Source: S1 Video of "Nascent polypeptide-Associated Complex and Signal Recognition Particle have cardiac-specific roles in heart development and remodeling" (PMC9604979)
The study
The authors use RNAi to knock down subunits of the Nascent polypeptide-Associated Complex (Nacα, bicaudal) and of the Signal Recognition Particle in the developing fly heart, and examine heart structure and function; they also test the human gene NACA in cardiac progenitor cells.

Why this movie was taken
It is the control (no RNAi knockdown) for companion movies of Nacα and bicaudal knockdown pupae. Living Drosophila pupae carrying the heart driver Hand4.2-GAL4 and a heart enhancer fused to tandem-Tomato (tdtK; called RFP in the caption) were filmed dorsal side up by widefield fluorescence. Single greyscale panel; bright midline signal is the heart reporter. In early pupae, the paper describes a larval aorta (anterior) and heart (posterior) separated by internal valves. Images were taken every 2 min from about 6-8 h after puparium formation, for about 80 h, at roughly 18-23°C, which may slow development. The caption mentions timestamps, but none is visible in the two frames checked. The file appears to repeat frames. No scale given.

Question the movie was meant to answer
How do the labelled heart tube and its surroundings look over the course of pupation in a control animal?

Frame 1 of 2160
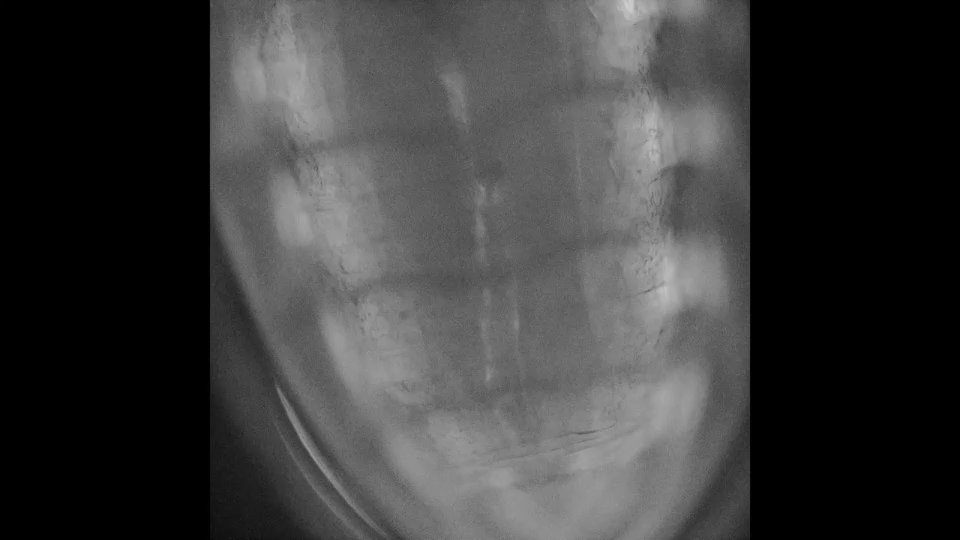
The Drosophila heart is a midline dorsal tube built from two rows of contractile cardiomyocytes enclosing a lumen, flanked by pericardial cells. In the larva, the wide posterior heart takes in hemolymph through ostia and pumps it forward through the narrower aorta, with internal valves separating the two. Other work shows that metamorphosis rebuilds this organ without replacing it: the most posterior cardiomyocytes are lost by programmed death, while larval aorta cells are respecified into the adult abdominal heart, gaining ostia and more myofibrils. Such remodelling demands heavy protein synthesis, which is why the companion movies remove Nacα or bicaudal, cofactors that meet nascent chains at the ribosome. This control shows what an unperturbed heart does.

Here the pupa still appears to carry its larval tube. Tandem-Tomato marks the cardiac walls as two thin parallel lines around a darker lumen toward the tapered, probably posterior, end, which fits the larval heart chamber. Further forward the reporter is patchy and mostly a single line, perhaps a narrower aorta or a wall partly out of focus; a small paired spot there might be a valve, but I cannot confirm it. The segmentally repeated bright lateral masses are probably fat body or other autofluorescent tissue. One frame cannot show beating.

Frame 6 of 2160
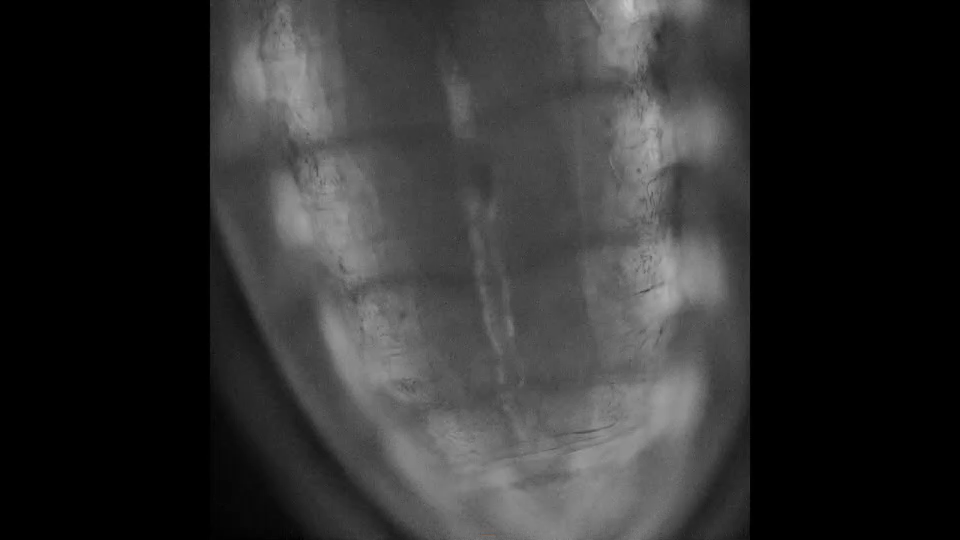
The heart is probably still a working larval tube, and its walls have changed position within a body that has barely moved. The two rows of cardiomyocytes marked by tandem-Tomato now form a continuous pair, running from the small paired spot back toward the posterior tip. The walls lie closer together posteriorly than before, and the whole tube slants slightly. Because the flanking tissue keeps its place, the tube or the tissue holding it must have moved, rather than the whole pupa.

Such a short interval is probably too brief for remodelling. Larval hearts beat several times per second, then slow and pause during the first day of pupal life (PMC4565115), so images minutes apart catch arbitrary phases of a beat or pause; contraction or a tug from body-wall muscle could explain the shift, though a small focus change is possible. The second wall now visible further forward shows that the earlier single line was probably just one side of the tube. The paired spot persists, which fits a valve without proving one.

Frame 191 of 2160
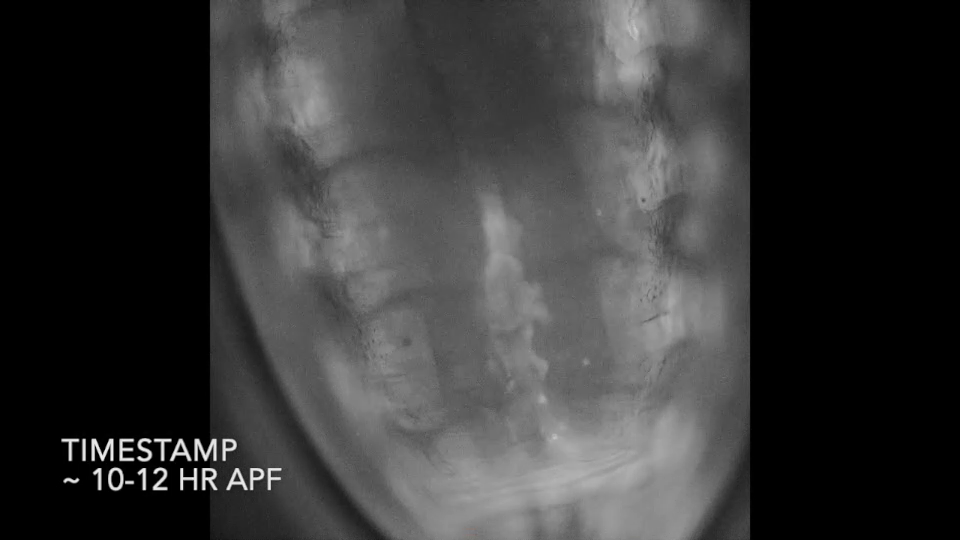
The heart tube is being displaced backward and compressed, and a bright body travels backward along it, by about 10–12 h after puparium formation on the movie's clock. The chamber walls first spread around a wider lumen. A bright round body then appears on the aorta, lies at the front of the chamber, where a valve is expected, within about eight minutes, and stays there for about an hour. It later breaks up or moves on, and a similar body settles beside the rear of the chamber. A clot or clump of cells carried by reversed flow and held at a valve could do this; so could a clump pushed along outside the tube.

Meanwhile the aortic stretch slides back to meet the chamber, and the walls kink and gather until tandem-Tomato marks a broad, crumpled band without a clear lumen. The anterior label confirms that the tapered end is posterior. The body ahead of the heart darkens, perhaps from the gas bubble that other work places beneath the heart shortly before pupal ecdysis (PMC4565115). That bubble, muscle contractions or hemolymph shifts could push the heart. Posterior cardiomyocyte death is less likely, since it is reported later and the reporter persists. Defocus contributes to the blurred walls, so I cannot tell folding from true shortening.

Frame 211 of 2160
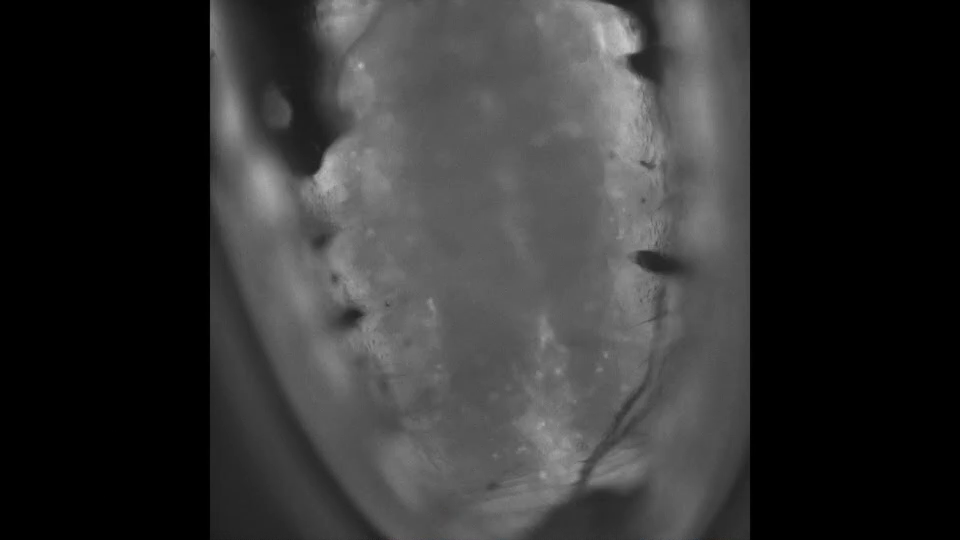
The pupa is going through the body movements of pupal ecdysis, which fits the muscle contractions proposed in the last note. The abdomen first drew forward, opening a dark, probably gas-filled space at the back of the puparium and carrying the heart with it. It then moved back into the posterior end, while dark pockets appeared along its flanks. Other work describes this sequence: abdominal contractions drive gas from behind the animal toward the front, making room for the head to evert. The head is out of view, so I cannot confirm eversion. The dark strand left beside the rear flank is probably shed larval tracheal lining.

The larval tube is no longer resolved; only faint midline traces and a speckled posterior patch remain. Changed depth and overlying loosened tissue could hide cardiomyocytes, so this is not evidence of their death. The specks could be fat-body cells, hemocytes or tube fragments.

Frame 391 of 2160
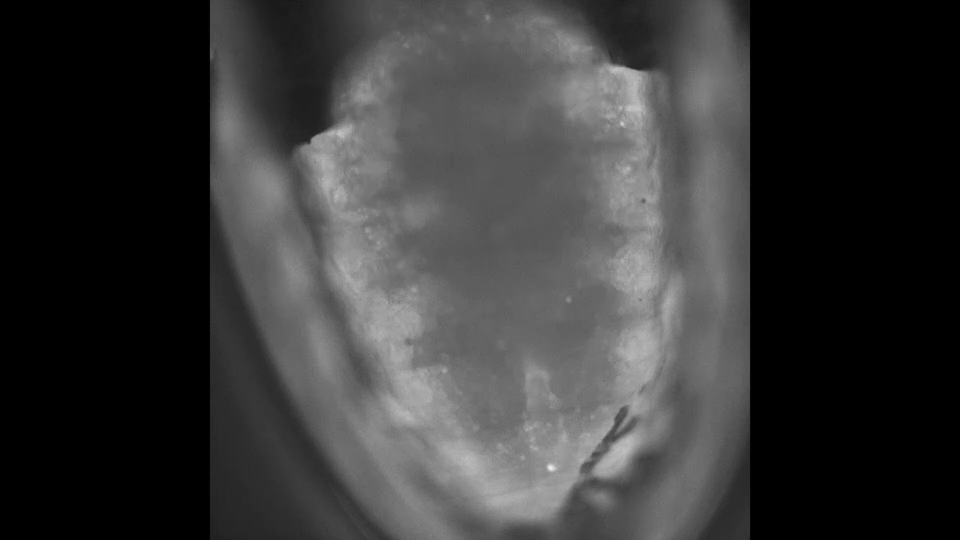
The pupa completes its ecdysis movements and then settles into a phase of internal rebuilding. For about an hour and a half the abdomen keeps moving: dark pockets open and close at the segment borders, mostly on one flank and then the other, the gap behind the tail reopens more than once, and the rounded front of the abdomen draws back into view. Alternating contractions of body-wall muscle, known from pupal ecdysis (PMC8331185), would shift gas around the animal in this way. The pockets then vanish, and the abdomen holds its position through about 14–16 h after puparium formation and beyond. The dark strand has shortened and crumpled at the rear, as expected of tracheal lining pulled out at ecdysis.

A short stretch of tandem-Tomato-positive tube remains at the posterior midline, so part of the larval heart has outlasted the upheaval. It alternates between a narrow streak and a wider, forked form with paired walls. Because this reverses, it probably reflects beat phases or focus rather than growth. Further forward the tube is hidden; other work finds its front part lying deep at this stage (PMC4565115), so its remodelling cannot be judged.

The flanking tissue, probably fat body, becomes lumpier and spreads unevenly inward, perhaps as its cells start to come loose, which may also explain the drifting specks. The bright posterior spot persists, but its identity is unclear.

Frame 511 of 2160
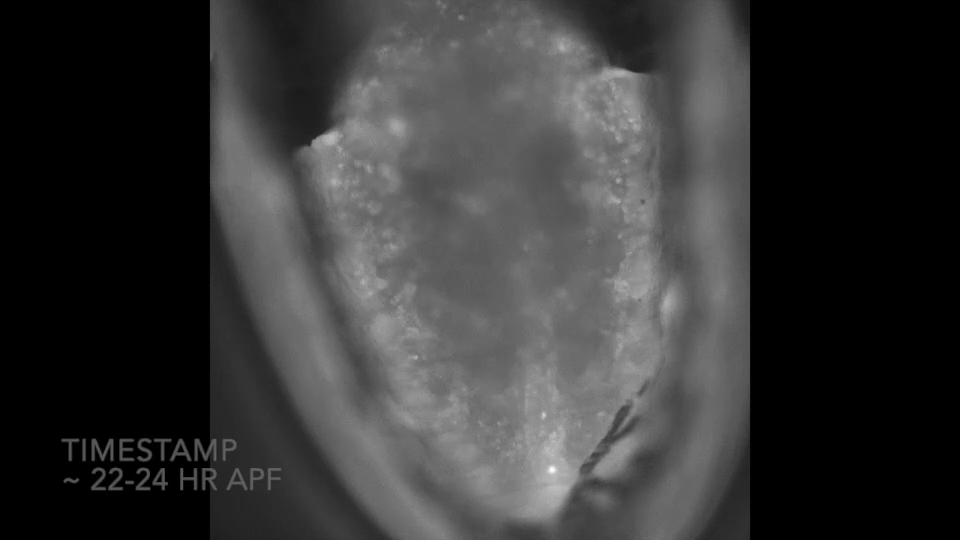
The larval fat body is coming apart into loose cells while the abdomen holds its shape, as the movie's clock moves from about 18–20 to 22–24 h after puparium formation. The flanking masses, earlier smooth sheets, gradually resolve into rounded, separate bodies, first along the sides and front, and blurred clumps then appear in the formerly empty-looking middle. This strengthens the fat-body reading. In other work, matrix metalloproteinases free these cells, with clear dissociation by about 10 h (PMC8464599), so the later separation here fits cool, slow development. The bodies shift between frames, so hemolymph flow or body movement probably carries them.

At the posterior midline, tandem-Tomato repeatedly marks two parallel walls around a darker lumen, so a short piece of heart is still a tube. From the middle of the interval a fainter, longer streak extends forward from it, suggesting that more of the heart persisted than was visible before. Other work finds the abdominal heart rising toward the dorsal surface after ecdysis (PMC4565115), which would bring it into view, although drifting fat cells could add to the haze. A small bright body shifts backward along the tube, inside or above it. The walls argue against wholesale cardiomyocyte loss so far, but cannot show respecification. The posterior bright spot stays put, suggesting it is attached rather than free-floating.

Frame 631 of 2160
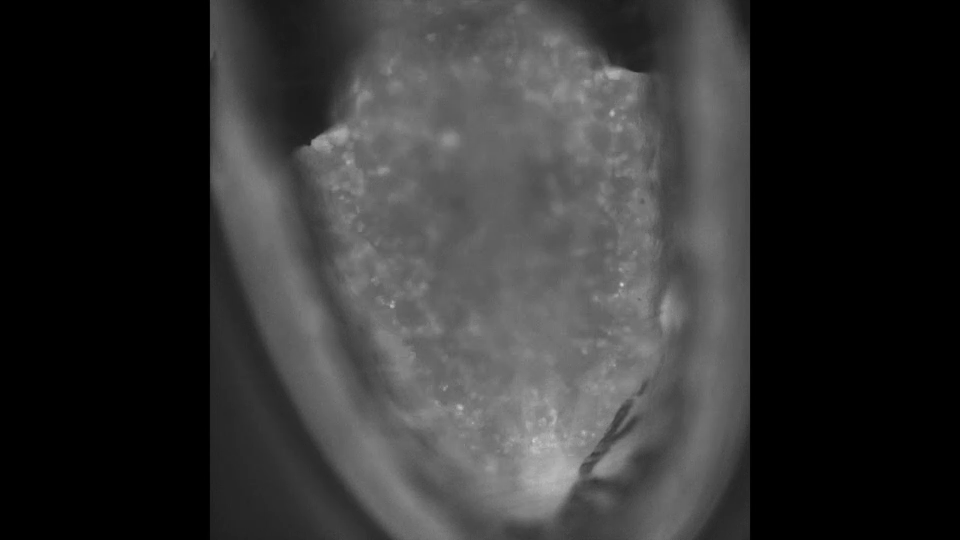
Freed fat body cells are filling the abdominal cavity as the movie passes its 22–24 h mark. Rounded bodies spread inward from both flanks and across the front, and the darker central region gradually shrinks while the abdomen keeps its outline. One blurred bright body toward the front drifts steadily to the midline, more like slow displacement than the tossing of a beating heart. Its identity is uncertain.

At the posterior midline, tandem-Tomato keeps marking two parallel walls around a darker lumen, supporting a surviving tube. Late in the interval the front end of this stretch shifts back, leaving a short stub near the tail, still two-walled and surrounded by bright specks. Other work places the loss of the posterior larval heart before about 32 h (PMC4565115), so the shortening may be its start, but fat cells covering the front of the tube or a depth change could look the same. The walls themselves do not yet look broken down. The bright posterior spot blurs and fades from view, weakening my earlier suggestion that it was a fixed structure; it may have detached, broken down or become hidden.

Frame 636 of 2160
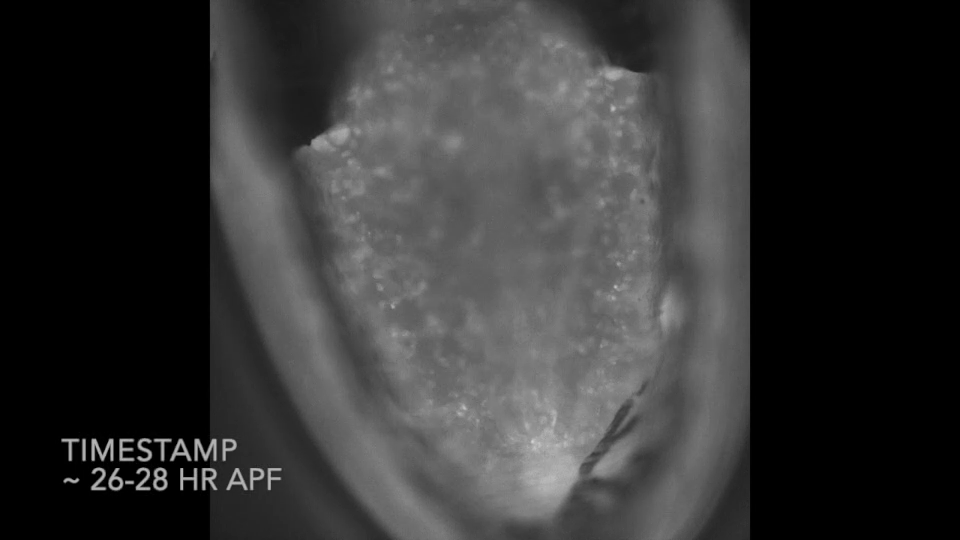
The abdomen is in a quiet stretch, with loose fat body cells around a heart that is mostly hidden, and the movie's clock now reads about 26–28 h after puparium formation. The body outline and the collapsed tracheal strand hold still, while the rounded fat cells along both flanks shift slightly and look a little crisper. That fits free cells nudged by hemolymph or small body movements, although a slight focus change could add to it.

The short stub of tube at the posterior midline persists, its two tandem-Tomato-positive walls still enclosing a darker space among bright specks. The cardiomyocytes there therefore still form a tube, although individual cells may be dying unseen. Other work places removal of the most posterior heart by about 32 h (PMC4565115), but the cool filming temperature may delay it. The blurred body near the anterior midline has barely moved, so it gives no evidence about heartbeat or flow.

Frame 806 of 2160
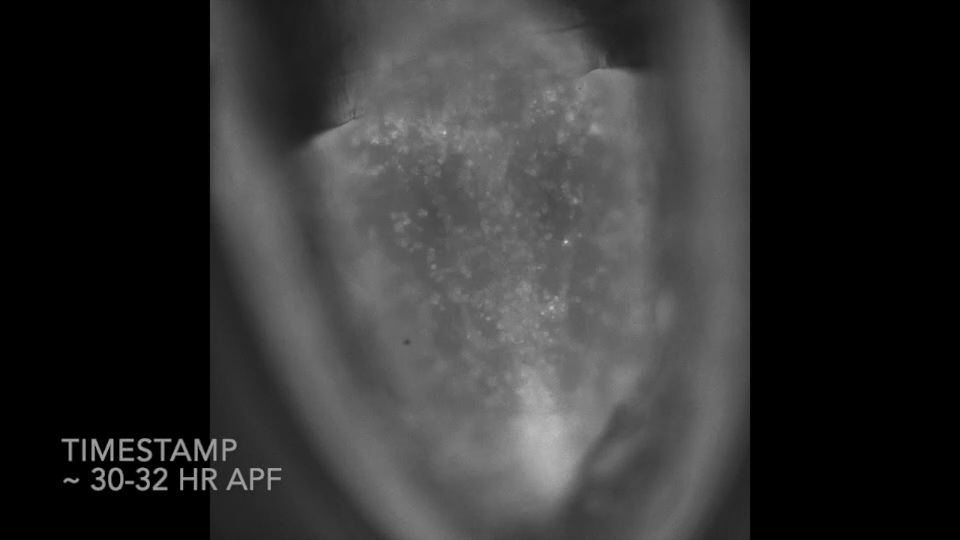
The posterior midline tissue is signalling more strongly, while the short larval tube within it stops being visible as a tube. Two walls can still be made out near the tail up to about the end of the 26–28 h label, and then give way to a bright, mottled patch. Death of the posterior cardiomyocytes, which other work dates to before about 32 h (PMC4565115), could cause this, but so could cells covering the walls. Over the same hours the tandem-Tomato haze brightens and reaches forward. Reporter accumulation in surviving cardiomyocytes could explain this, as could the tube rising toward the dorsal surface or scattered light from fat cells.

An abrupt focal shift then brings the dorsal midline into view, so the sudden appearance of many sharp central cells is not a migration. It does show that loose cells, probably fat body, lie over the central abdomen as well as its flanks. By 30–32 h, they cluster more densely just ahead of the bright tail region, and a faint paler midline band runs forward between darker areas. That band could be the remodelling heart tube, but its cell walls remain unclear.

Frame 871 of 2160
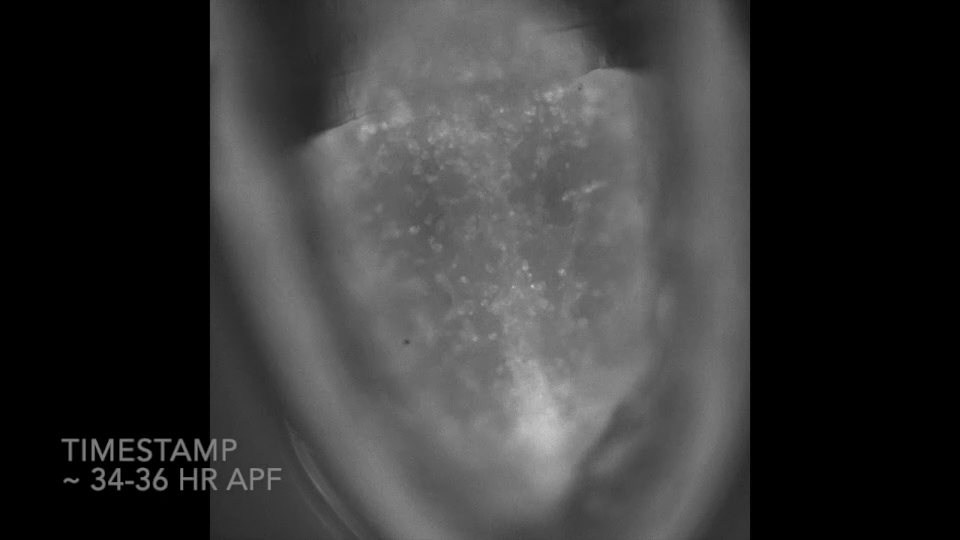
Loose cells are circulating or being pushed around within an abdomen that keeps its shape, as the movie's clock reaches about 34–36 h after puparium formation. Their pattern keeps reshuffling without a steady net direction, which fits hemolymph flow or small body movements better than coordinated migration. Many look small for larval fat cells, so my earlier label was too confident; some are probably hemocytes, which in other work spread through the abdomen and take up dying larval tissue at about this stage (PMC3863427).

The paler midline band stays in place between its darker flanks while these cells change position, strengthening the idea of a fixed structure such as the remodelling heart, or tissue attached to it. The tandem-Tomato-rich region near the tail keeps its contrast with the tissue beside it, including at its rear end, and its forward taper persists, so the signal gives no hint of cardiomyocyte loss here; stray light brightens the whole scene partway and makes small changes unreliable. No paired walls or beat are resolved, so conversion of aorta to adult heart remains unconfirmed.

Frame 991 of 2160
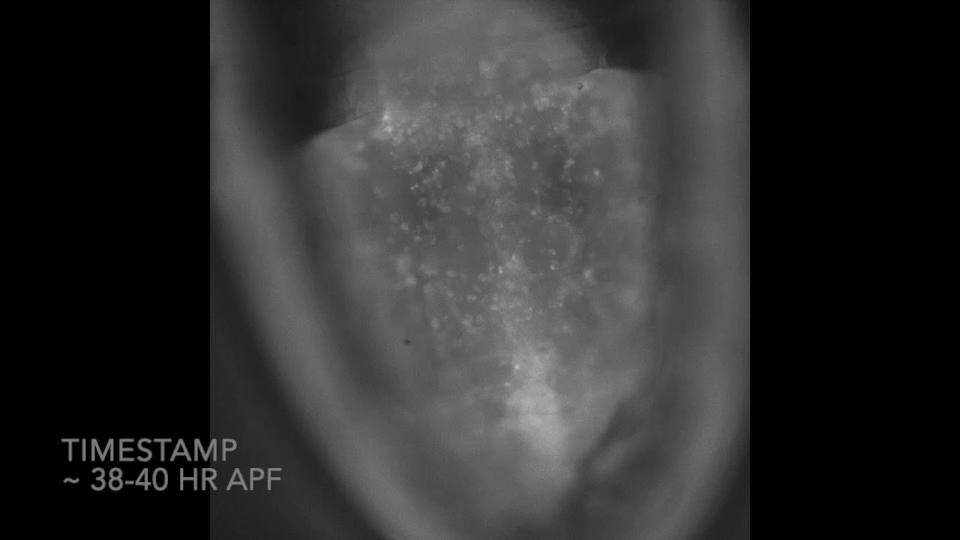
The dorsal midline now reads more convincingly as a continuous organ, probably the remodelling heart, by about 38–40 h after puparium formation. Early in the interval, the tandem-Tomato-rich tail region joins the paler midline band as a long streak tapering forward. It stays in place while loose cells rearrange around it, so drifting cells alone cannot explain it. Reporter accumulation in surviving cardiomyocytes could make it clearer, as could thinning of the overlying cells.

Later the streak becomes patchier, and the tail region looks mottled and somewhat dimmer. Death of the most posterior cardiomyocytes could contribute, but cells passing over the tube or a depth change could look the same. With no resolved walls, lumen or beat, conversion of larval aorta into adult heart remains an inference from other work.

The loose cells, probably fat body cells and hemocytes, still show no steady net direction, so hemolymph or body movements probably keep shifting them.

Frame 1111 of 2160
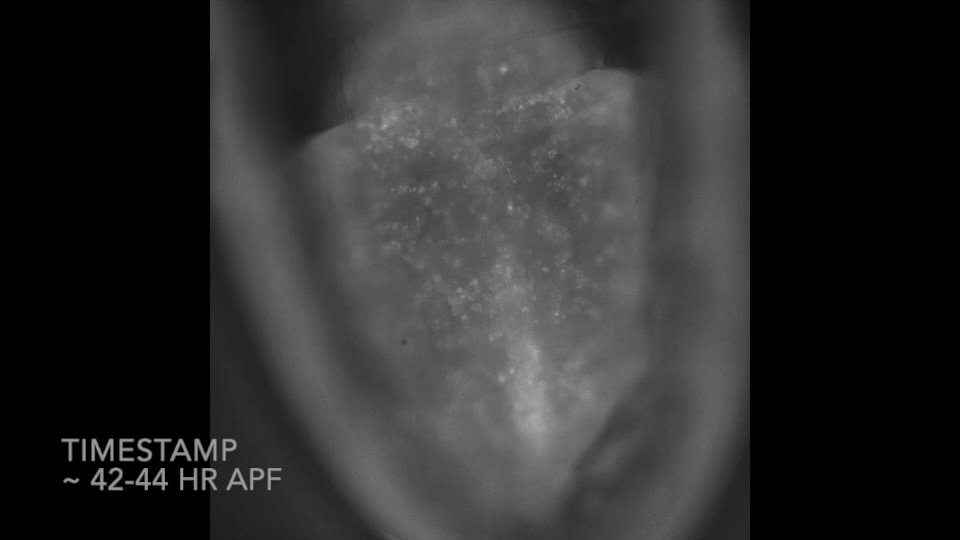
The posterior heart is resolving into a narrower, straighter structure by about 42–44 h after puparium formation. The tandem-Tomato-rich tail region starts as a broad, uneven patch, then slims stepwise over several hours into a streak with cleaner sides, while its rear end stays in nearly the same place. Cardiomyocytes drawing into a compact tube as they remodel could produce this; so could the clearing of fat cells or dying tissue that blurred its edges, or a small change in depth. The persistent streak weakens my suggestion that the mottling marked breakdown of the whole region, though a few posterior cells may still have been lost.

Further forward, the midline stretch brightens early, then fades and becomes speckled as loose cells gather beside it, so those cells may be masking the tube. They keep reshuffling elsewhere without a clear net direction, fitting passive movement. Walls, lumen and beating remain unresolved, so adult heart function cannot be judged.

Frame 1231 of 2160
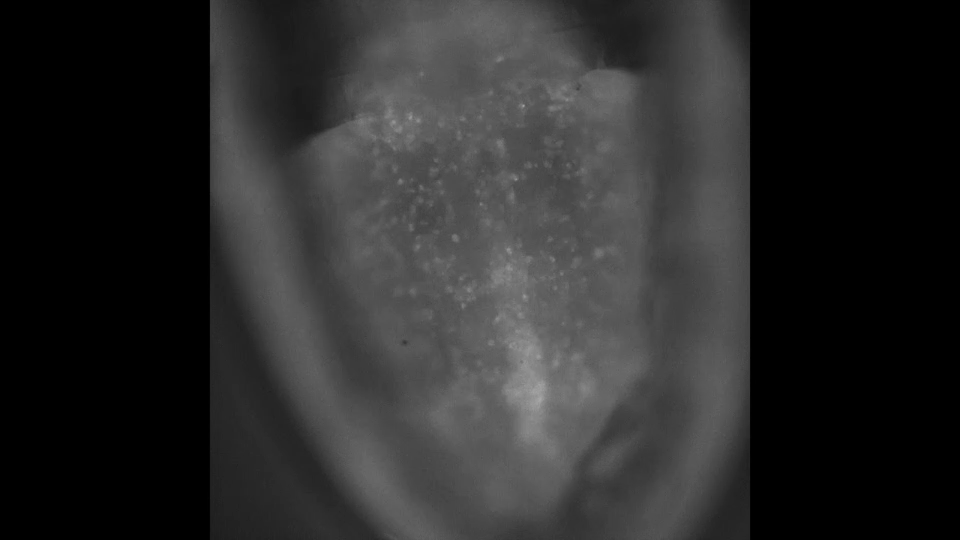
The posterior heart persists as a continuous midline organ past the 42–44 h mark and keeps the narrow form it had reached. The tandem-Tomato-positive streak holds nearly the same width along its length, with the same axis and rear end, although its outline looks uneven where it tapers forward and bends slightly near the tail. The earlier slimming has therefore lasted for hours, which fits cardiomyocytes drawn into a more compact tube, but also lasting clearance of blurring tissue above it or a stable change in depth. By the end the streak is patchier and dimmer, with small round cells scattered over it. Other work finds the heart silent through most of the second day of pupal life (PMC4565115), so the steady outline need not mean that a beat was missed.

The loose cells beside the midline begin in clumps and end more evenly spread as single bodies, so they are probably still free in the hemolymph. Other work has hemocytes clearing larval debris during metamorphosis, but no engulfment is visible. Without resolved walls or beating, the state of cardiomyocyte remodelling remains unknown.

